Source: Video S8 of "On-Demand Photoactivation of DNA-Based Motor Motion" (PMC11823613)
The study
The authors build cell-free rolling motors, 5 µm silica beads coated with DNA "legs" that can bind RNA "fuel" on a gold-coated chip. The enzyme RNase H cuts RNA only when it is paired with DNA. They test whether UV light can control these motors.

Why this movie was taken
It tests a "brake" and "fuel" design. Light-cleavable DNA strands are meant to anchor the bead, and light-cleavable RNA strands cover the fuel; UV (375 nm) is meant to cut both. A circle was patterned with UV, positioned using the bead's location in brightfield. Left panel: brightfield; centre: Cy3 fluorescence (red); right: merge. Cy3 is on the RNA fuel and is quenched by BHQ2 on the covering strand, so signal reports uncovered fuel; it can fall through fuel cleavage or photobleaching. Frames are 10 s apart, for 12 min 40 s; clock in min:s. 100× objective. Scale bar probably 5 µm, as in the related figure; not stated for the movie.

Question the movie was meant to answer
How do the bead's position and the Cy3 signal behave over time, before and after UV patterning, and how do they relate to the drawn shape?

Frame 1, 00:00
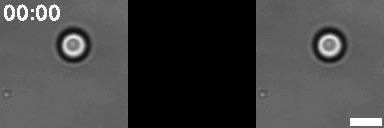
The motor here is a single 5 µm silica bead whose DNA legs can pair with RNA fuel strands fixed to the gold-coated chip. In motors of this type, RNase H cuts only the RNA paired with a leg. The freed leg then binds fresh RNA ahead, and because the spent ground behind offers nothing to hold, the bead rolls forward as a burnt-bridge ratchet. This version adds two locks. Light-cleavable DNA strands should anchor the bead as a brake, and light-cleavable RNA strands cover the fuel so that the legs cannot pair with it. UV at 375 nm should cut both, so a circle placed by the bead's own location tests whether light can release the motor and also lay out where it can feed.

At 00:00 the system appears locked. The Cy3 channel is dark everywhere, including beneath and around the bead, as expected if BHQ2 on the covering strands still quenches the fuel's Cy3. Darkness alone cannot separate quenched fuel from absent fuel, or from signal below the display threshold; a rise after UV would settle that. The bead sits alone on the surface, sharply ringed in brightfield, but one frame cannot show whether the brake is holding it; that needs its position over time.

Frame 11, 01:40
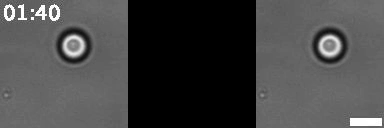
The motor stays locked through these 100 seconds: the bead holds its place to within about a tenth of a micrometre (if the bar is 5 µm), no more than image drift could explain. That stillness suggests attachment. A free 5 µm silica bead resting just above a surface would be expected to wander a few micrometres by Brownian motion in this time, so something is holding it to the chip. The DNA brake strands are the likely tether, with many duplexes sharing the load, but nonspecific sticking would look the same until UV is applied.

Cy3 also stays dark around and beneath the bead, so no uncovered fuel has appeared at this display setting. This fits covering strands that remain paired with the fuel, leaving the legs little to bind and RNase H few RNA–DNA hybrids to cut at the bead. Nothing yet indicates that UV has arrived, making this a pre-release baseline.

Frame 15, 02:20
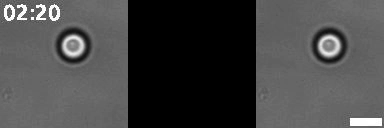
The motor is still locked, and nothing in these 40 seconds points to UV release. The bead shifts by no more than the frame-to-frame jitter, and its ring pattern, which depends on its height relative to focus, stays the same, so it neither rolls nor visibly lifts off the chip. Cy3 remains dark, with no sign of uncovered fuel at this display setting.

The longer baseline, now 2 min 20 s, shows that whatever holds the bead does not let go on its own over this time. If DNA brakes are the tether, that is expected from many duplexes acting together: one strand that opens can re-pair while its neighbours keep hold. Brake and fuel cover cannot be separated yet, because a bead with no accessible fuel would not roll even if unanchored, though it should then diffuse. Nonspecific sticking also remains possible.

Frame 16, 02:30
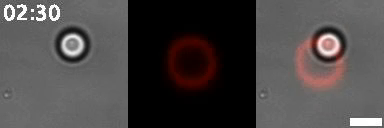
UV has now uncovered a closed track of fuel. Between these frames Cy3 rises from dark to a ring about 6.5 µm across (if the bar is 5 µm), as expected if the covering RNA was cut into fragments too short to stay paired, carrying BHQ2 away. UV damage to the quencher itself could also raise Cy3 without freeing fuel; bead movement along the ring would argue against that. The sharp boundary fits release only where light fell, since the fuel is fixed to the chip, and the weaker signal inside may be scattered UV or blur.

The bead's centre lies on the ring, slightly inside its midline, so its contact patch should have received UV too, cutting brakes and exposing fuel for legs and RNase H. The bead has shifted only about 0.2 µm. That is more than any 10 s step before UV (under 0.1 µm), but a single small step cannot separate a loosening brake from a slight drift, so release is hinted at rather than shown.

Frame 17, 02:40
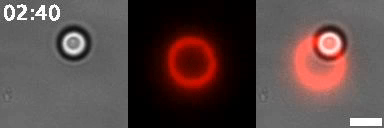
UV release of the fuel has gone much further: Cy3 on the ring rises about threefold in 10 s without the ring widening, probably because more covering strands have been cut and their BHQ2-bearing pieces have left. The 02:30 frame likely caught this partway, though video compression may exaggerate the step. The faint signal inside the ring and the halo outside it rise too. Some fuel there may have been uncovered by scattered UV, but out-of-focus light from the bright track would look similar.

The bead is starting to come loose. It shifts about 0.3 µm outward while the ring stays put, several times its largest 10 s step before UV, so stage drift does not explain it. The move is across the track, from just inside its midline onto it. Some brakes have probably been cut, and legs may be pulling the bead toward newly uncovered fuel, but neither travel along the ring nor free diffusion is established yet. The ring is slightly dimmer on the bead's side, but has no clear gap, so RNase H has not visibly depleted fuel there, and the bead's own optics could account for that dimming.

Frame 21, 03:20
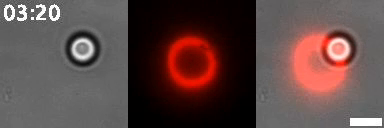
The motor is released and probably rolling on the uncovered fuel. In 40 s the bead travels about 1.7 µm (if the bar is 5 µm), in steady steps of roughly 0.3–0.5 µm per 10 s, all one way and bending with the ring, so its centre stays on the track. A freed bead could diffuse this far, but would be expected to take larger, erratic steps. Something therefore still binds it to the chip while letting it advance, probably leg–fuel duplexes that form ahead as RNase H clears those behind. This also argues against the Cy3 rise being only quencher damage.

A small dark notch now appears in the ring beneath and just behind the bead's centre and lengthens along its route. Its narrow width suits the bead's small contact patch, as expected if RNase H cut fuel there. The rest of the ring stays bright, so general photobleaching does not explain it, although the bead still overlies the notch and may shade it. The direction was probably set by chance.

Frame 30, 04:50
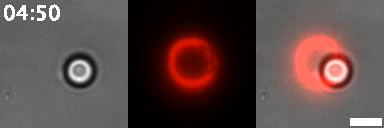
The motor keeps rolling one way along the fuel track, burning it as it goes. The bead covers about 4 µm in 90 s (if the bar is 5 µm), still at about 0.4–0.5 µm per 10 s without a long pause or reversal. That steadiness suggests leg binding, RNase H cutting and leg release continually hand the bead on to fresh RNA.

The Cy3 loss has become a thin, ragged trail following the bead's route. Its oldest part now lies clear of the bead and stays dark, so shading, the doubt I raised at 03:20, cannot explain it; local fuel cleavage can. The rest of the ring remains bright, which argues against bleaching.

The trail is narrower than the track and leaves fuel beside it, so the contact patch can wander sideways within the ring. The bead starts this stretch on the outer side, returns to mid-track by 03:50 and stays close to it until 04:20. It then cuts inward, with its centre about half a micrometre inside the midline at 04:50. Having been turned back once from the outer side, it probably responds to missing accessible fuel at the track's edge.

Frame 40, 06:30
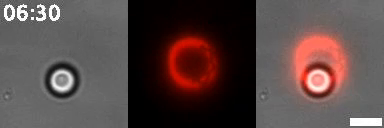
The motor is still burning its way one way around the track, and the track continues to bend its path. The bead covers roughly 4 µm in 100 s (if the bar is 5 µm), at about the same speed as before and without reversing. By 06:30 it has carried its trail through nearly half the ring.

It also keeps wandering across the track's width: from the inner side at 04:50 to mid-track by 05:10, then sharply inward between 05:40 and 06:00. Yet it never cuts across the centre, probably because few legs find accessible fuel there.

The RNase H trail lengthens with the bead and its old part does not refill, as expected for fuel fixed to the chip. It remains patchy, with fuel islands left beside it, so forward bias probably needs only local depletion under the bead, not complete clearing. The unvisited arc dims slightly too, probably through photobleaching, but stays continuous, so bleaching cannot account for the trail.

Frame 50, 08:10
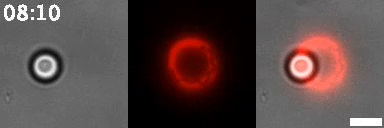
The motor is still rolling in its original direction, and the fuel boundary still turns it. The bead covers about 4.4 µm of path in 100 s (if the bar is 5 µm), again about 0.4–0.5 µm per 10 s. That constancy suggests RNase H activity and fuel supply have not noticeably fallen off.

The bead stays on the inner side of the track until 07:00, swings to the outer side by 07:20, then turns sharply and follows the curve, easing inward by 08:10. A burnt-bridge motor tends to run straight, because spent fuel lies behind it, so a curving track should carry it outward. Probably, once the legs on the outer side find no uncovered RNA, those on the inner side pull it round.

The narrow, patchy Cy3 loss follows it and now spans more than half the ring, leaving fuel beside it. Bleaching probably dims the unvisited arc a little more, but that arc remains continuous, so the bead still has fresh fuel ahead before reaching its own spent ground.

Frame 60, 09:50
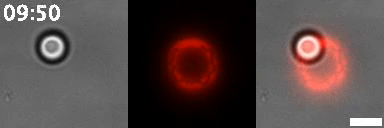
The motor goes through a second cycle of running straight and then being turned by its track, which strengthens the idea that the fuel boundary steers it. From 08:30 to 09:20 the bead runs almost straight for about 2 µm (if the bar is 5 µm) while the ring curves away, carrying it to the outer side. It then turns sharply and is back near mid-track by 09:50. A burnt-bridge motor has no reason to turn there unless legs on the outer side lack uncovered RNA, so those on the inner side probably pull it round. Speed holds at about 0.4 µm per 10 s even through the turn, so enough legs still engage fuel.

The arc just crossed was still bright at 08:10 and is now dim and broken, while the unvisited arc fades only slightly; local RNase H cleavage explains that contrast better than shading or bleaching. The trail covers roughly four-fifths of the ring, leaving less than 4 µm of fresh arc before the bead meets its own starting ground.

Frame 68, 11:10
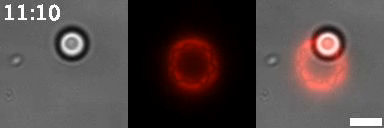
The motor has all but completed its lap and is arriving on ground it has already spent, without slowing. In 80 s the bead covers about 3.7 µm of path (if the bar is 5 µm), still about 0.4–0.5 µm per 10 s, so RNase H turnover and the fuel under the contact patch still sustain rolling. A small loose particle nearby wanders several micrometres, apparently reversing direction, while the bead keeps its heading. That argues against fluid flow carrying the motor.

The bead weaves less widely than before, within about 0.4 µm of mid-track: it moves out from the inner side by 10:20, eases back inward by 11:00, then veers outward again. Fuel lost under its inner path may be favouring the outer side now, though swings this small could be chance.

Behind it, the last well-filled arc is now thinner and dimmer along the bead's route, leaving mainly an outer strip. Only about half a micrometre separates the bead from its starting angle, so almost no untouched track remains. Just ahead, the first pass left an outer strip of Cy3 beside its trail. Such leftovers could still feed a second pass, so a complete stop there is not certain.

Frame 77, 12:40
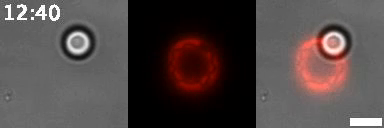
The motor has finished its lap, run onto its own spent ground and turned back. The bead passes its starting angle at about 11:30 and overruns it by roughly 1 µm (if the bar is 5 µm), slowing from about 0.45 to 0.3 µm per 10 s by 12:00. It edges outward by 12:10 and retraces about 1.2 µm by 12:40, ending close to its starting angle. This is the first sustained reversal, and the ring does not shift with it, so stage drift does not explain it.

The bead makes the overrun on the outer side of the track, along the strip its first pass had spared, and Cy3 there falls by nearly half in about a minute. RNase H is therefore probably still cutting leftover fuel, and this second pass opens a gap across the track. Just beyond, the first pass had run on the outer side and left fuel on the inner side instead. The bead turns back about where these lanes meet, probably because the outer lane ahead was already spent and the inner strip lay out of the legs' reach.

The return path lies about as far out as the outbound one or slightly farther. The similar speed suggests rolling on remaining outer fuel, but 30 s cannot exclude tethered wandering. The patterned fuel therefore guided the motor for a full lap, and its own burning probably closed the route. The movie ends before showing whether it stalls.

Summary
The motor is a silica bead whose DNA legs bind RNA fuel on the chip. In such motors, RNase H cuts the bound RNA, freeing the legs to bind fresh fuel ahead. From 00:00 to 02:20 the bead stays put and Cy3 stays dark, consistent with anchored legs and covered fuel. At 02:30 a ring of fuel is uncovered through the bead's position; by 02:40 it is about three times brighter and the bead has begun to shift. By 03:20 the bead is moving one way along the ring, at about 0.4–0.5 µm per 10 s (if the bar is 5 µm), leaving a narrow trail of lost Cy3. This is about 2.7 µm per minute, in line with the more than 1 µm per minute reported for 5 µm RNase H motors (PMC11273449). It is a quarter round by 04:50 and on the opposite side by about 07:00. It completes the lap at about 11:30, overruns its start by about 1 µm, then turns back about 1.2 µm by 12:40.

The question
The movie clearly answers how position and Cy3 relate to the shape. Before patterning, the bead holds still without signal (00:00–02:20). Afterwards Cy3 rises in a circle (02:30, 02:40) and the bead follows it all the way round, never crossing the centre (03:20–12:00). Cy3 falls mainly along its route: at 09:50 the crossed parts of the ring keep about 60% of their peak signal, the arc still ahead about 80%. The slower general dimming is probably bleaching. The mechanism is answered only partly. One bead, with brake and cover presumably cut together, cannot separate their roles, prove the initial anchor was the DNA brake, or show RNase H dependence. Rotation of the featureless bead is not visible either.

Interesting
1. The bead repeatedly drifts outward on nearly straight runs, then turns inward (07:20–07:30, 09:20–09:50), and it also turns back from the inner side (06:00–07:20). Inward turns are sharpest when it lies outside mid-track. Legs at an edge probably run out of fuel, so those on the other side pull it round. I am moderately sure, because any path that stays on a ring must turn back at its edges. Vary track width and curvature, and test whether turns coincide with the fuel edge.

2. The trail is narrow and patchy, leaving fuel beside it at 12:40. Confinement therefore does not need full clearing; local depletion probably gives enough forward bias. After 11:30 Cy3 also falls steeply in an outer strip spared by the first pass, so leftover fuel is probably usable. Vary RNase H dose or fuel density and measure persistence, or release a second bead on the same track.

3. The bead reverses about where its outer lane meets the outer lane of its first pass (12:00–12:40). Spent RNA ahead may send it back, but 30–40 s cannot exclude tethered wandering, so I am unsure. In the study's companion square-track movie, a bead also goes back and forth after nearly a lap, then stalls for the last 12 min or so. Record longer over many beads, re-supply fuel ahead with a second UV pattern, and block RNase H after the lap.

